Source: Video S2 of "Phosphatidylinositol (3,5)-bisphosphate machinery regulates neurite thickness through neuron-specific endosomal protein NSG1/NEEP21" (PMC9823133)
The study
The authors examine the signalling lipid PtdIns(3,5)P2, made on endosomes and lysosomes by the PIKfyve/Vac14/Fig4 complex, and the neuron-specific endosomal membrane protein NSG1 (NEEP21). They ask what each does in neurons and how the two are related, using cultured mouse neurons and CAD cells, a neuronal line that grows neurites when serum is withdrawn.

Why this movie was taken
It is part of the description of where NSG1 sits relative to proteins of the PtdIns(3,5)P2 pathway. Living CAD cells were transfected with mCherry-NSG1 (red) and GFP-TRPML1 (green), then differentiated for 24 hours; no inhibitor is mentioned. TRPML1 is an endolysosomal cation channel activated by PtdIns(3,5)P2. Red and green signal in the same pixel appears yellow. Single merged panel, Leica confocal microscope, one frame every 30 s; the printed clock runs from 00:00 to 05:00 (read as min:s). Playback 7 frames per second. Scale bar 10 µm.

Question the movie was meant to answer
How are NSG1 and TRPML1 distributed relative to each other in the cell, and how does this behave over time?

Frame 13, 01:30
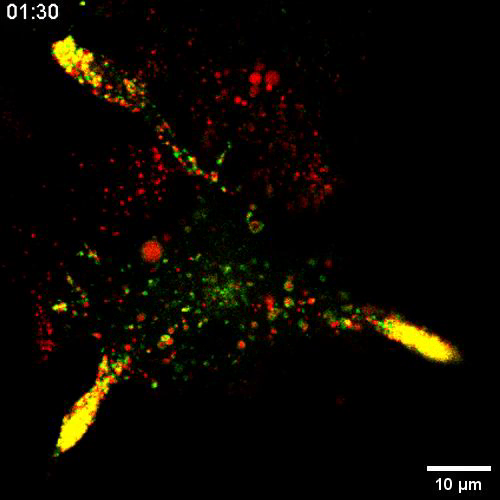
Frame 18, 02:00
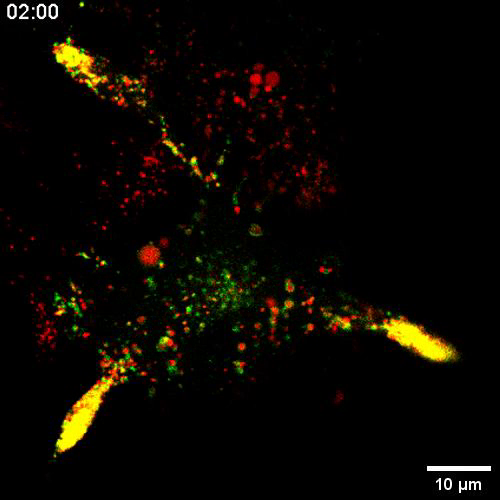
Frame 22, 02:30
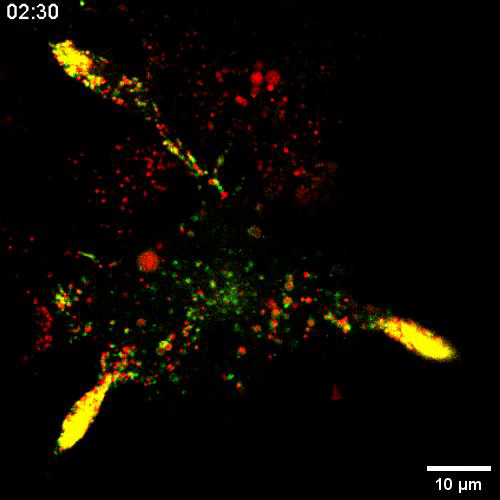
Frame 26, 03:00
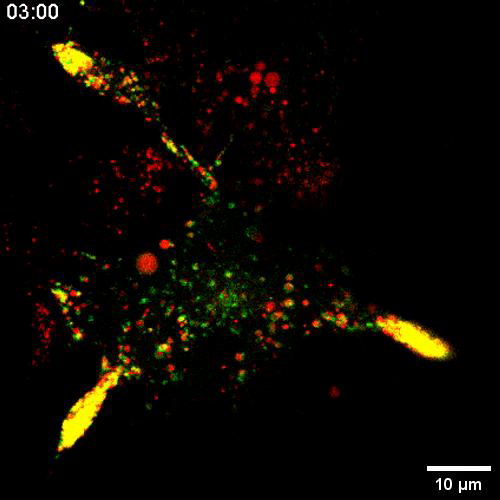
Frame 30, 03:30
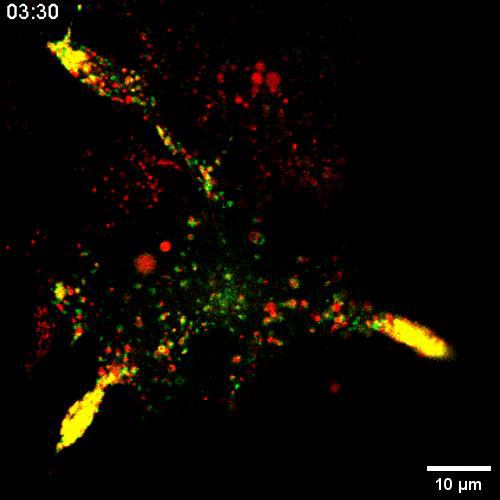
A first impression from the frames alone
Separate NSG1 and TRPML1 compartments progressively enter a previously empty zone. Seen: from about 01:30, and clearly by 03:30-05:00, NSG1-rich, TRPML1-rich and mixed puncta appear up to 6-9 µm beyond their first limit. They stay sparse and individually resolved, unlike the saturated process pools. Inference: a thin edge of the cell may be spreading with endolysosomes following, or existing lamella may be invaded by outward transport. In other cells, outward lysosome movement and exocytosis supply membrane to spreading edges.

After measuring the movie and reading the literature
Vesicles fill a new zone between two arms
In one nerve-like cell filmed for five minutes, labelled internal vesicles spread about 6-10 micrometres beyond their first limit between two of the cell's arms, while other contents of the cell shift the same way; whether the cell edge itself spread could not be tested.

The cause cannot be settled from this movie: there is no membrane marker to show whether cytoplasm already filled the zone, and no z-stack. What is certain is the redistribution, in one cell.

This CAD cell has three arms packed with vesicles. Between the lower and right arms, the area beyond the first vesicle limit is empty at 00:00. Red (NSG1) and green (TRPML1) puncta then accumulate to 23 and 16 at 05:00, at four of four thresholds. The front advances 6.4-10.5 µm in six of eight columns and little in the two nearest the right arm. Of 31 puncta in newly occupied territory, 16 lie in this zone, and none of 8 losses do.

The vesicles are not mainly separate. Depending on the time point, 39-76% of red puncta in the zone have a green partner, far above chance and similar to the soma. Single-colour puncta do exist. The paper reports 59% overlap.

Nor do they move alone. Three of three landmarks shift the same way: a large vacuole by 4.5 µm, a ring-shaped organelle by about 3 µm and the perinuclear haze by 2.5 µm. The lower arm's tip shortens by about 2 µm. This makes local spreading or shifting of the cell, with its contents following, my best guess at 55%. It remains an inference.

Several results weigh against it. Dim signal precedes vesicles clearly in one patch, but across the zone in only about half of blocks, 8 of 17 to 15 of 24 depending on the grid, so edge-first arrival is unsupported. The opposite side does not empty steadily. Spots in the neighbouring cell sharpen over time, which allows a small focus change, although soma sharpness shows no trend. Invasion of an unseen lamella stays possible, because the background is clipped to black.

Repetition is weak: one of five other movies, Video S1, shows a small advance; the DMSO movie shows none and the three inhibitor movies opened lose territory. With one cell each, no drug conclusion follows.

The source passages and relevant figures do not describe this event. The nearest paper I opened films lysosomes entering developing protrusions, though there forced dispersion reduces protrusion. What is new is one example with these two markers. A membrane dye with a short z-stack, every few seconds, would decide whether the edge precedes the vesicles.

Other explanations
1. Existing, unseen lamella invaded by outward transport: about 20%. For: black level clipped to 0; Citrine-filled cells in Fig. 3C extend beyond NSG1 puncta. Against: vacuole, ring and haze also shift. 
2. Focus or tilt change bringing puncta into view: about 15%. For: still images are described as single-plane and no z-stack is given; neighbour-cell spot sharpness rises from 0.97 to 1.20, and total red spots rise 532 to 641. Against: soma spot sharpness shows no trend (red 1.53 to 1.54, green 1.43 to 1.40; a 1-px blur drops red to 0.79), soma counts 160/156 to 178/159, and the zone fills stepwise outwards. A local change is not excluded. 
3. Dispersal from the shortening lower process: about 7%; could explain the cluster beside it at 05:00, not the whole front. 
4. Stage drift or scaling: about 3%. 
5. Lysosome exocytosis driving spreading: a mechanism under the best explanation, not testable here.

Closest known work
Nearest opened: PMC13703789 (passages): LysoTracker-labelled lysosomes filmed moving into developing protrusions (Fig. 4F, Movie S5); it cites outward lysosome traffic as supporting protrusion and spreading, while its forced dispersion reduces protrusion. Same: endolysosomes enter a cell margin over time. Differs: not CAD cells, no NSG1 or TRPML1, and it has perturbations. 
PMC5585371 (opened in passages): Nsg1 passes briefly through the surface and moves bidirectionally in dendritic endosomes. Differs: no cell-edge event. 
Not opened, abstracts only: PMC3240744, Arl8/SKIP/kinesin-1 needed for outward lysosome distribution; PMC11621854, TRPML1 and LAMTOR1 in dendritic lysosome positioning. 
Left as new: only one example with this pair of markers, in a CAD cell between two processes.

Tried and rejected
Rejected as full explanations: stage drift, saturation change, threshold choice and random colour overlap. Focus: soma sharpness steady, neighbour sharpness rising, so only weakened. Edge-before-vesicle order: clear in one patch, about half over the zone, so dropped as support. My first vacuole/ring track began at wrong coordinates and was replaced by; registration of crops with saturated processes was not used as motion. Vesicles were not tracked: 30 s steps leave identities ambiguous.

